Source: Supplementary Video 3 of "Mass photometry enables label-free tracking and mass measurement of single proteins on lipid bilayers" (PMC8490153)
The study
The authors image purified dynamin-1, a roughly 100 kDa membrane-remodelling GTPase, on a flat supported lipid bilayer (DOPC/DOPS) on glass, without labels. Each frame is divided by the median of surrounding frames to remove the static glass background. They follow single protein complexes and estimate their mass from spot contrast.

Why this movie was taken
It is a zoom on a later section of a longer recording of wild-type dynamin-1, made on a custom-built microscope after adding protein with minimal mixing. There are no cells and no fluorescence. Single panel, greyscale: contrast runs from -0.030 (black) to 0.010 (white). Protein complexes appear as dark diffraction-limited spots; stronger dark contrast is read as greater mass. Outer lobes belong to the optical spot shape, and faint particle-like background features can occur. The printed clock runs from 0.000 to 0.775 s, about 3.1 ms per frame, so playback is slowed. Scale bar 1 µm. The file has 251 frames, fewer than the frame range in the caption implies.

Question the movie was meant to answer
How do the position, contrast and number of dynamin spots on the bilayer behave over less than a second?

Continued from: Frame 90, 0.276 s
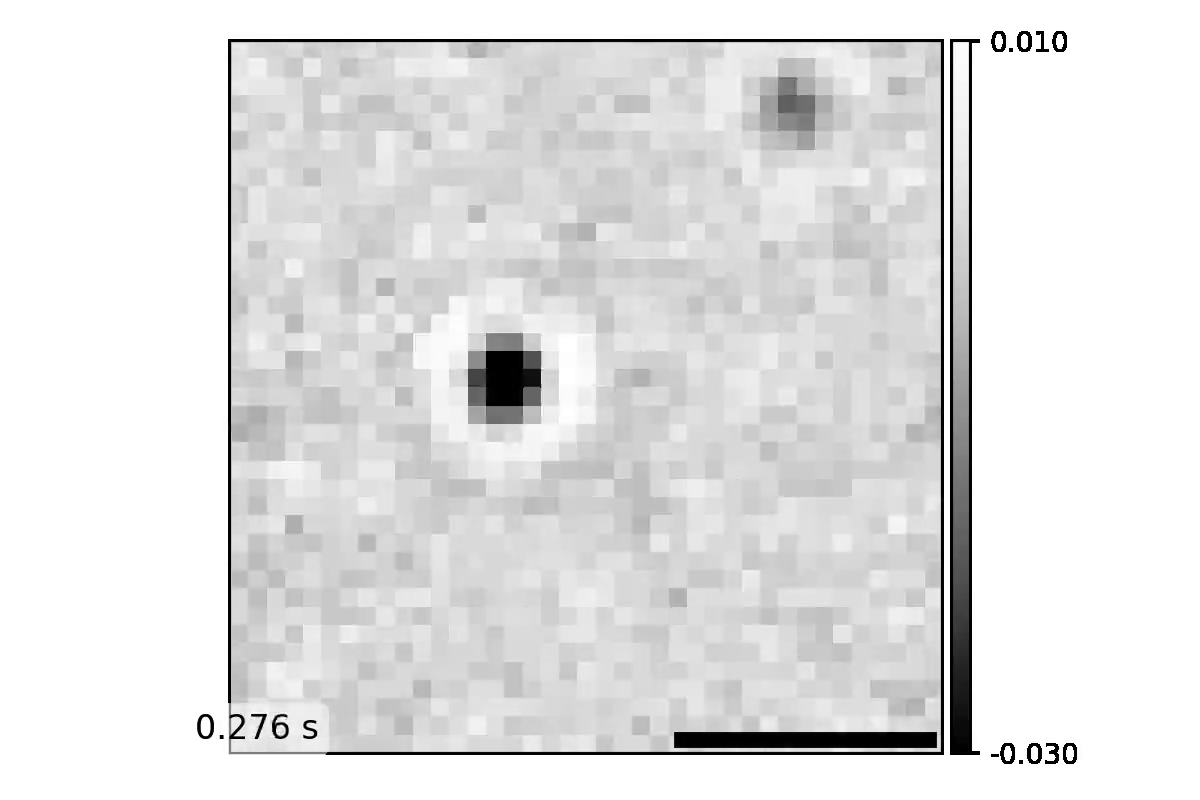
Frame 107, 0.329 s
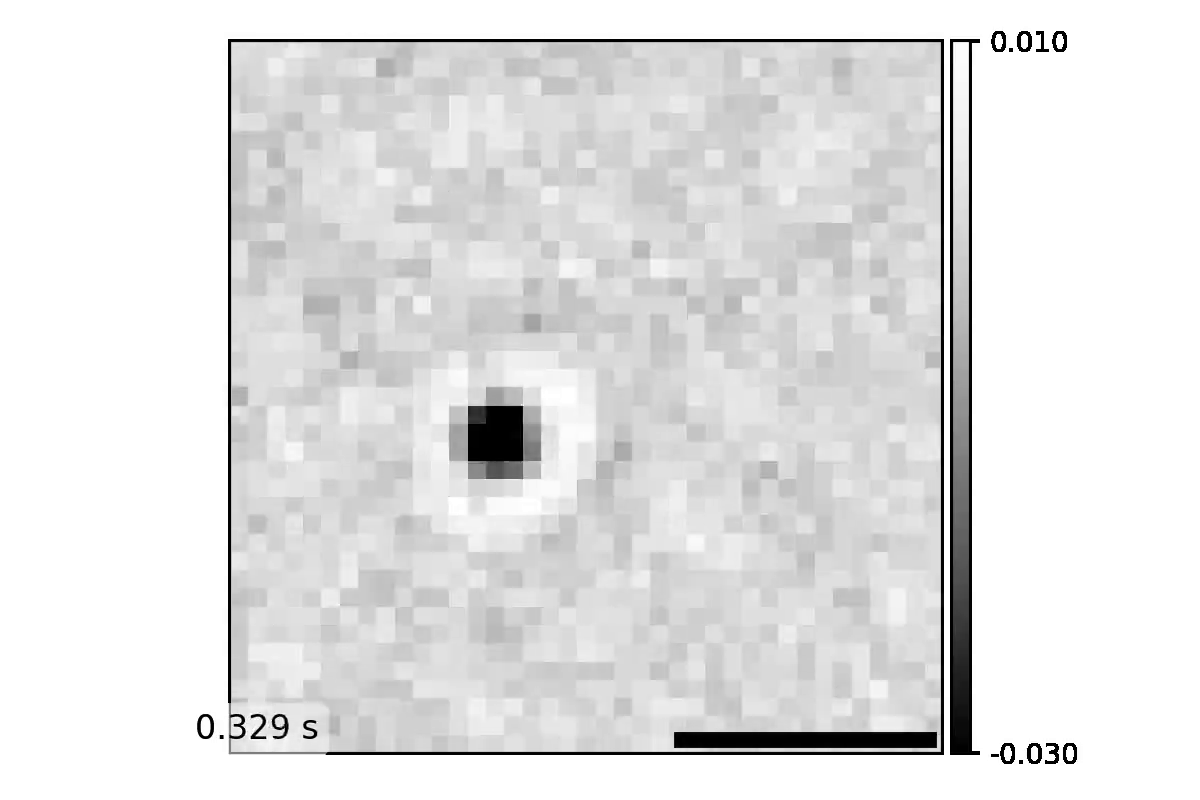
The large dynamin-1 oligomer is left alone in this patch as its smaller neighbours leave it. It keeps diffusing: it shifts slightly until 0.285 s, steps back about 0.1 µm by 0.295 s, reverses by about 0.18 µm by 0.304 s, then creeps on to end about 0.22 µm from its start. The reversal supports reading the earlier fast run as chance. Its centre stays saturated.

The persistent smaller complex stretches at 0.285 s, probably sliding during the exposure, and is compact again about 0.15 µm away at 0.295 s. It is gone by 0.304 s. It was then about 0.2 µm from the edge, so it probably slid out of view, though detachment is possible. At about 1.7 µm from the oligomer, it is very unlikely to have merged with it.

A second complex, cut by another edge, holds its place from 0.295 to 0.304 s and leaves at most a trace by 0.310 s. Since both are visible at 0.295 s, it is not the first complex relocated. With so few complexes, an empty surround may be chance.

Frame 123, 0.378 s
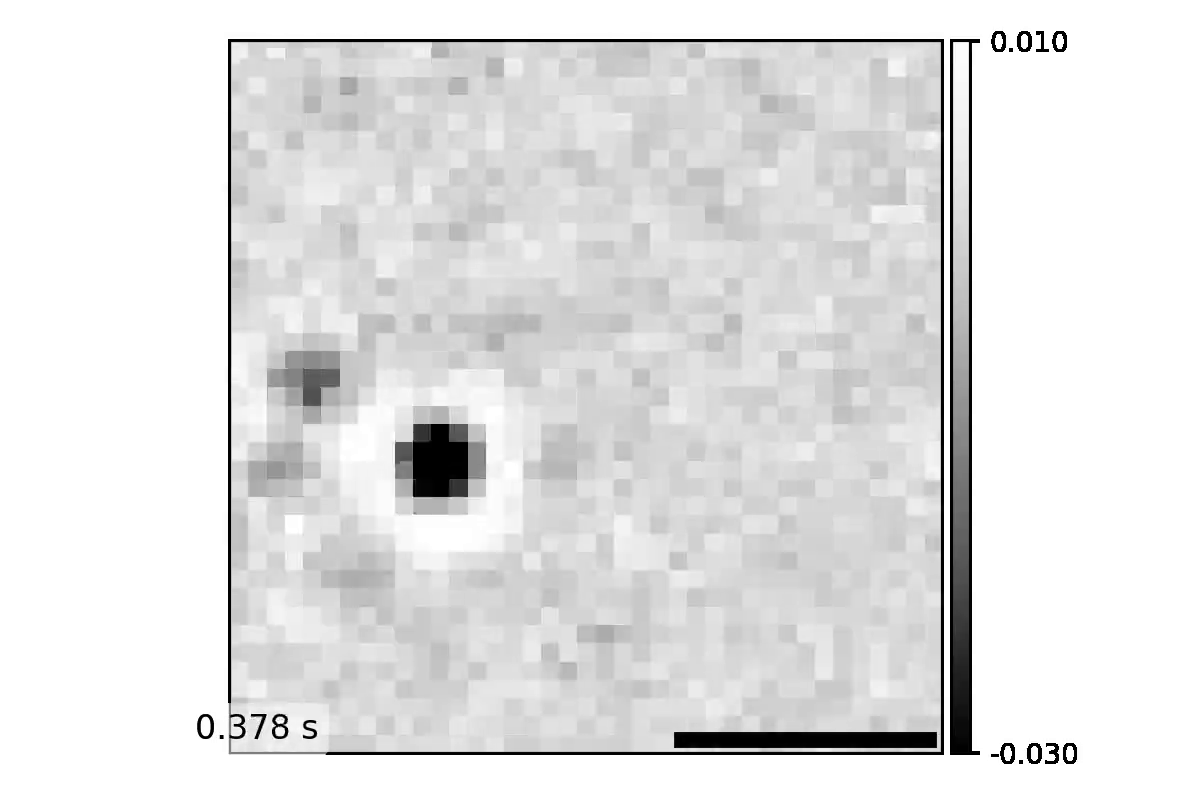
The bilayer around the large dynamin-1 oligomer is repopulated within 10 ms, supporting the view that its empty surround was chance. A small complex appears near the edge by 0.338 s and keeps almost the same place through 0.378 s, probably pinned. A second is present by 0.353 s, shifts about 0.1 µm toward the oligomer by 0.363 s, then lingers. These two stay separate, about 0.3–0.35 µm apart, so nothing shows them assembling.

The oligomer barely moves until 0.353 s, shifts slightly, then moves about 0.17 µm by 0.378 s, bringing both neighbours to roughly 0.6 µm. Such closeness fits chance diffusion; no contact or attraction is shown. The mobile complex looks darker once it is compact, but less motion blur and the oligomer's nearby optical lobes could change its contrast, so subunit gain is unproven.

Elsewhere, a faint complex probably slides in across an edge at 0.363 s, lies about 0.2 µm on at 0.369 s, and is gone by 0.378 s.

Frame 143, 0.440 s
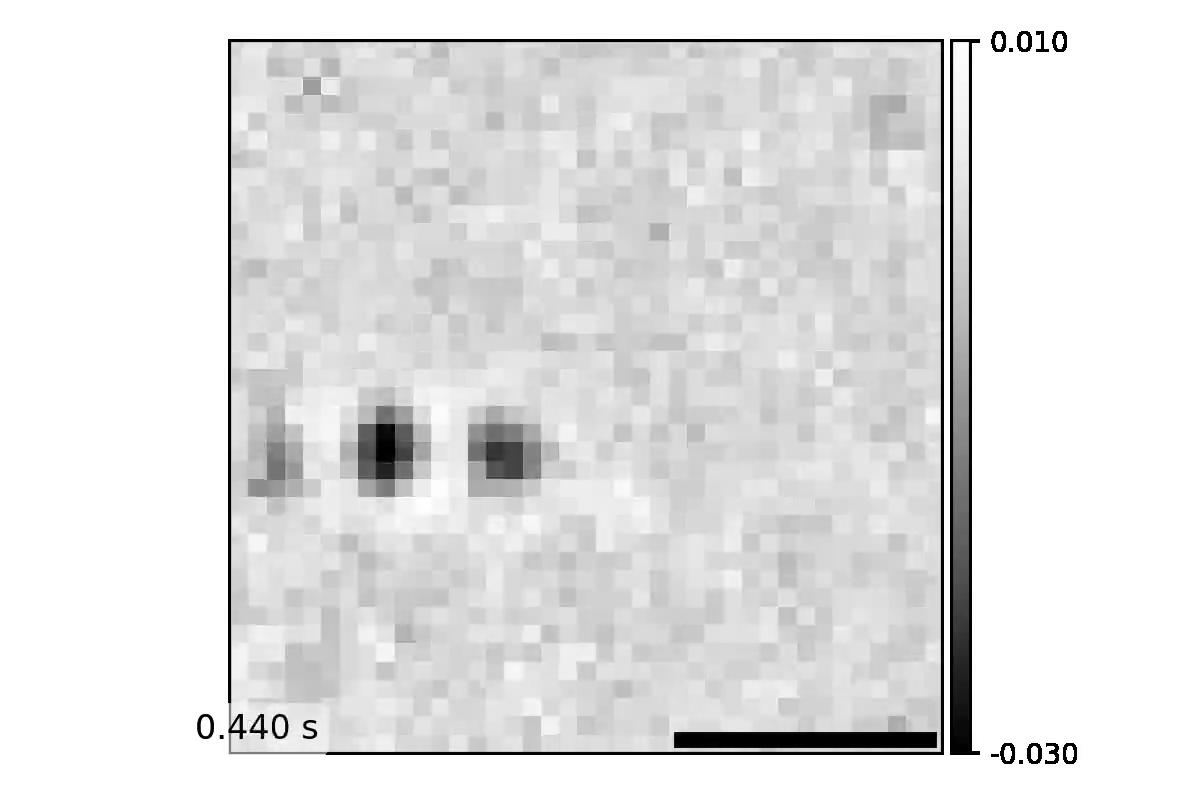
The large dynamin-1 oligomer most likely splits into two smaller assemblies, its first clear mass change. Until 0.431 s it stays saturated, compact in most exposures, wandering about 0.1 µm or less between views. It is elongated at 0.434 s, and by 0.437 s two complexes lie about 0.36 µm apart; by 0.440 s they are about 0.45 µm apart and flank its last position. One just reaches the display limit and the other is weaker. The heavier lies closer to that position, as expected if the parent's mass was divided between them. A new arrival alone would not explain the oligomer's lost contrast, and one complex jumping mid-exposure would not give two spots in successive exposures.

Weak stalk contacts probably gave way, or two assemblies had been only loosely associated; nothing here shows that GTP hydrolysis is involved.

The mobile neighbour reaches the edge by 0.388 s and has essentially left by 0.400 s. The other stays nearly fixed throughout, supporting pinning, and is not seen touching the oligomer.

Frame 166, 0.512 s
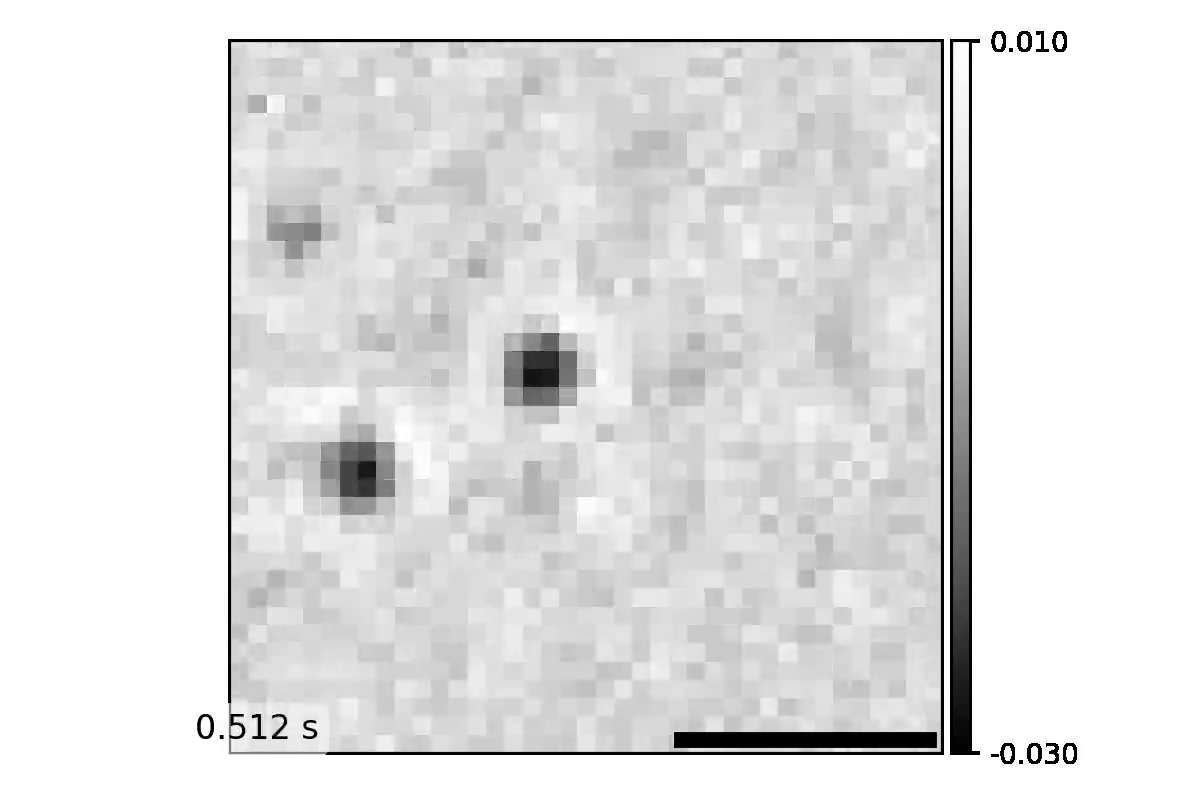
The two assemblies from the large dynamin-1 oligomer meet again for about 20 ms, but probably without restoring the parent. They stay 0.3–0.5 µm apart at first, close to about 0.25 µm at 0.462 s and separate to 0.4 µm, so meeting does not always join them. By 0.474 s they are replaced by one saturated spot, compact for two exposures. From 0.481 to 0.493 s it is stretched in every exposure and its axis turns, as for two complexes about 0.15 µm apart. The parent was round in nearly all exposures, as is a lasting joined complex of a dynamin variant in a comparison recording. Side-by-side lingering, or a loose contact for a few milliseconds, therefore fits better than firm rebinding. Independent diffusers would occasionally stay this close by chance. They are apart by 0.496 s and about 0.8 µm apart by 0.505–0.512 s.

A third, weaker complex seen at 0.496–0.499 s about 0.4–0.5 µm from both is gone by 0.502 s. It could be a small fragment or a passing complex.

The pinned neighbour remains at its site, clear to 0.502 s and fainter afterwards as the outer complex comes to about 0.3 µm. The new faint spot about 0.9 µm from it at 0.512 s is therefore another complex.

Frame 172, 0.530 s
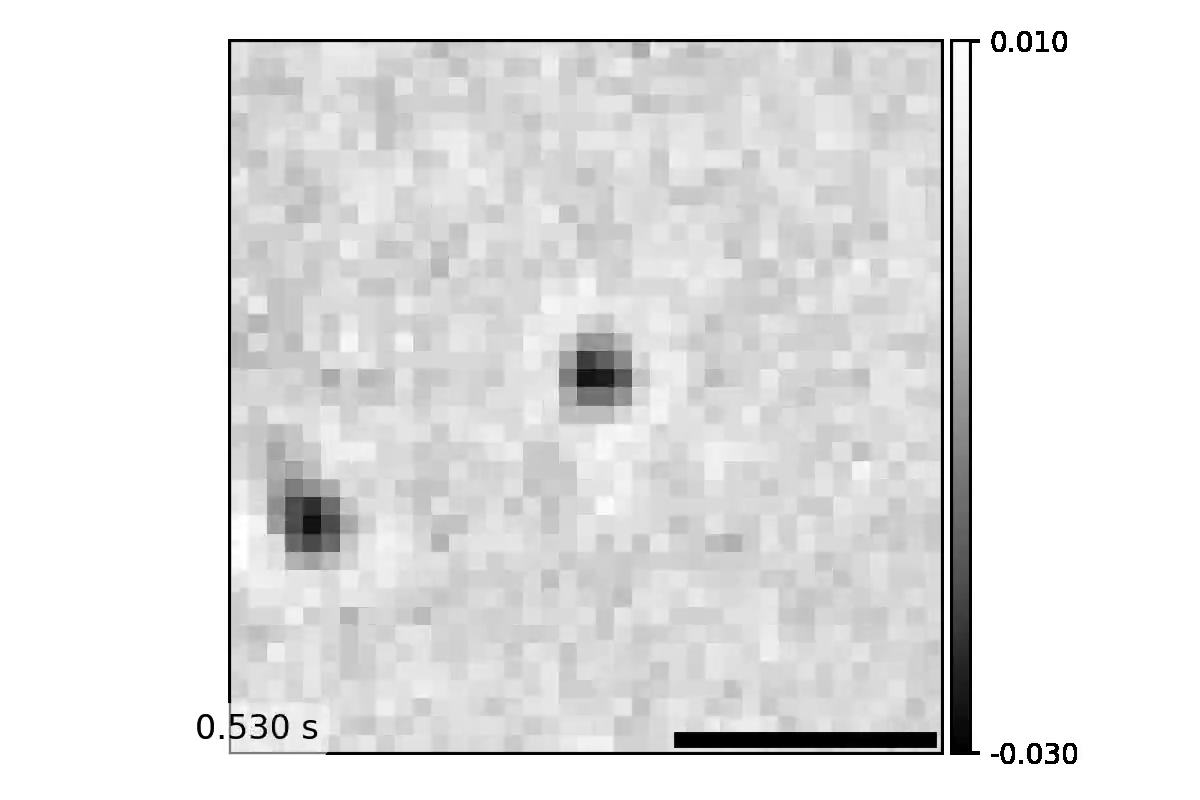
The two products of the large dynamin-1 oligomer now behave as independent complexes, and their gap grows from about 0.8 to 1.2 µm. Most of the widening comes in the last 6 ms, when both happen to step outward. Before that, each wandered back and forth by about 0.1 µm, so independent diffusion explains the separation without active repulsion. Both cores stay compact and near the display limit, in keeping with the split and with roughly similar masses, but near saturation equal subunit numbers cannot be claimed.

A weak shoulder beside the outer complex stays almost in one place while that complex moves around it. It lies at the site of the pinned small complex, so this is probably that complex, still held and about as dark as before, as the outer one drifts to within 0.2–0.3 µm. No fusion is shown.

The third complex darkens at 0.515 s, shifts about 0.2 µm, fades by 0.518 s and is gone by 0.521 s. Brief slowing followed by fast diffusion or detachment could each explain this, so it is not evidence of growth.

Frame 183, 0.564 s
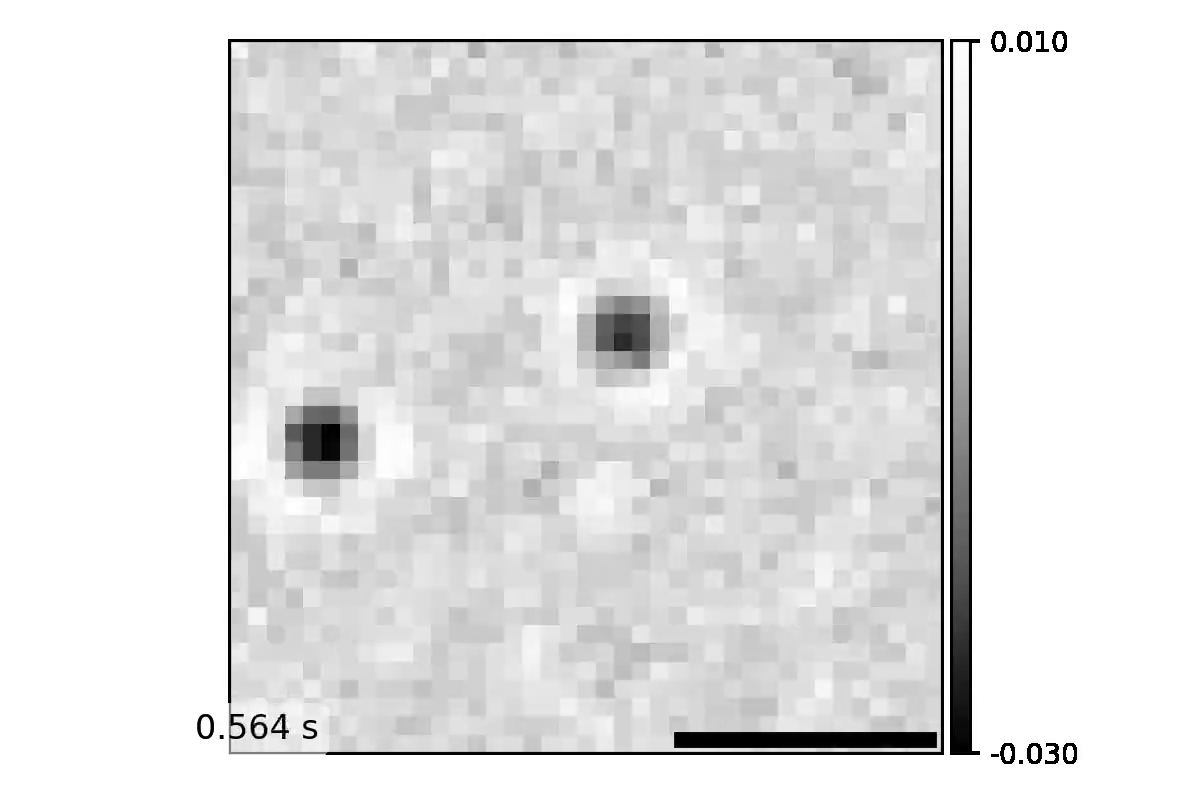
The two large dynamin-1 complexes produced by the split stay apart and wander independently. Their gap narrows from about 1.2 to 1.1 µm by 0.546 s, then returns to about 1.2 µm, as expected without attraction or repulsion. The outer one moves about 0.3 µm in all, the inner about 0.2 µm in smaller steps.

The outer complex passes within about 0.2 µm of the pinned small one at 0.533–0.540 s, and their signals overlap. By 0.546 s the pinned complex is gone from its site after about 0.2 s there, while a weak shoulder shows briefly on the outer complex's other side; by 0.549 s the outer one is compact again. The small complex may have been knocked free or carried along for an exposure or two, or have left by chance. Capture is not supported, since the outer complex gains no lasting contrast of the expected size.

Contrasts otherwise fluctuate. The outer complex is palest when broad at 0.540 s, then compact and saturated at 0.564 s, when the inner one is weaker. Sliding within an exposure probably explains much of this.

A third, moderately dark complex is compact at 0.536 s, almost 0.9 µm from both, and absent by 0.543 s. Brief binding or fast diffusion could explain it.

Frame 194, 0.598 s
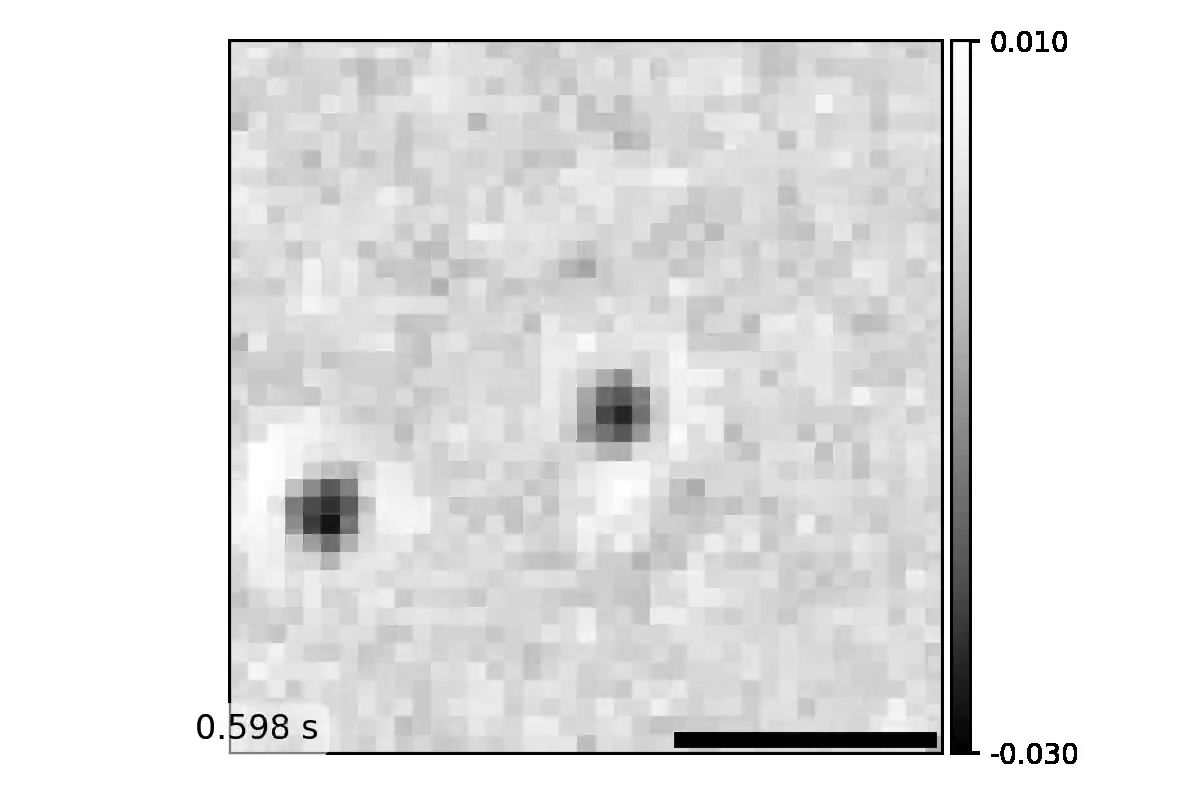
The two large dynamin-1 complexes left by the split approach each other but do not rejoin. Their gap shrinks from about 1.2 to 0.8 µm by 0.583 s, holds to 0.586 s, then reopens to about 1.2 µm by 0.598 s. Most of the approach is made by the inner complex, which moves about 0.3 µm between 0.571 and 0.583 s and then turns back. A gap of 0.8 µm is far beyond the reach of protein contacts, so this is not a failed binding attempt, and the reversal fits independent diffusion.

The outer complex stays within about 0.1 µm until 0.592 s, then shifts nearly 0.3 µm in 6 ms. The two have thus swapped roles since the last interval, when the inner took the smaller steps, so neither has a fixed mobility. The inner complex pales at 0.577 and 0.586 s and darkens again in between, probably from motion blur or noise, not repeated subunit loss and gain. No smaller complex is clearly seen arriving, which leaves no visible source for growth.

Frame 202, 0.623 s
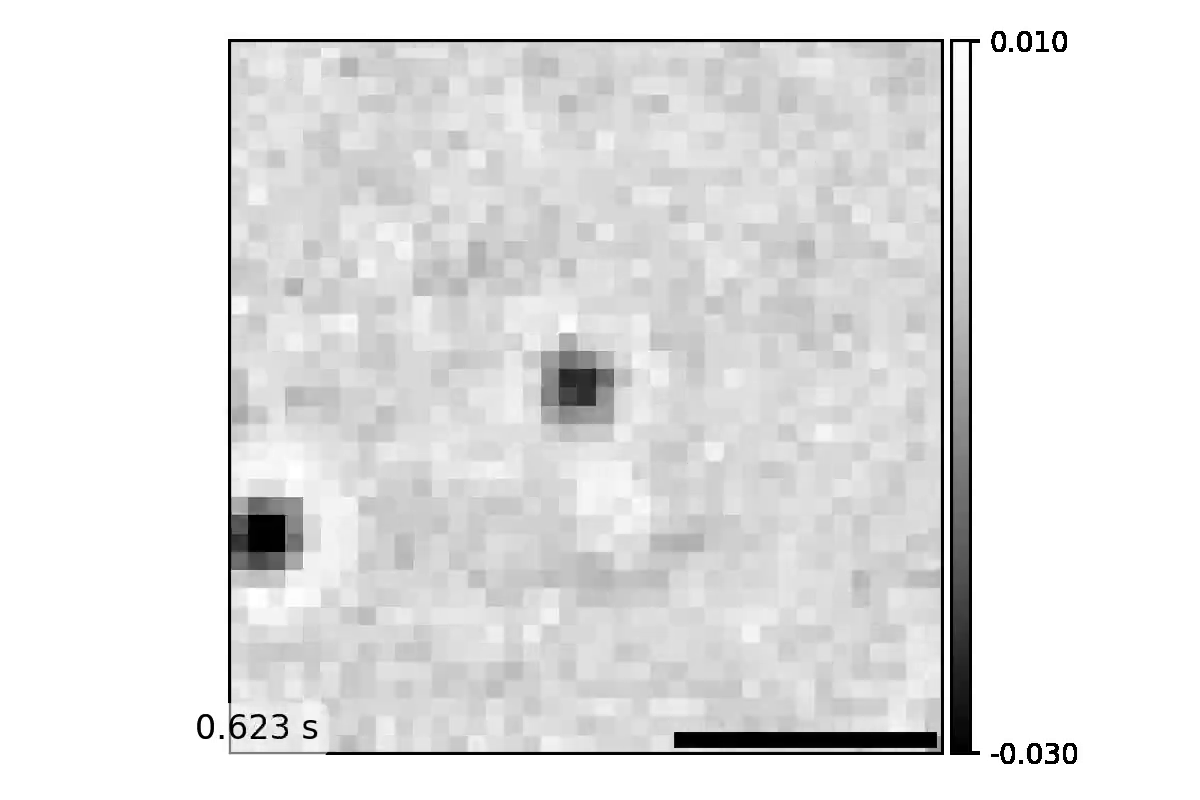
The two large dynamin-1 complexes stay separate and drift farther apart, from about 1.2 to 1.3 µm, beyond direct contact. The gap first fluctuates between about 1.05 and 1.2 µm. Most of the widening comes between 0.614 and 0.620 s, when the outer complex shifts about 0.17 µm toward the edge. The inner one hardly moves then, so one independent diffusive excursion explains the separation without repulsion. The inner complex otherwise wanders by 0.05–0.12 µm between views and ends about 0.17 µm from its start.

The outer complex has a broader saturated core at 0.614 and 0.623 s and looks paler at 0.620 s, probably from motion blur. Since it is now repeatedly darker than the inner one, the split may have been unequal, although their earlier changes of order leave this open. No smaller complex joins it, so subunit gain is unsupported. A weak signal cut off at the far corner at 0.608–0.611 s may be a passing small complex or background.

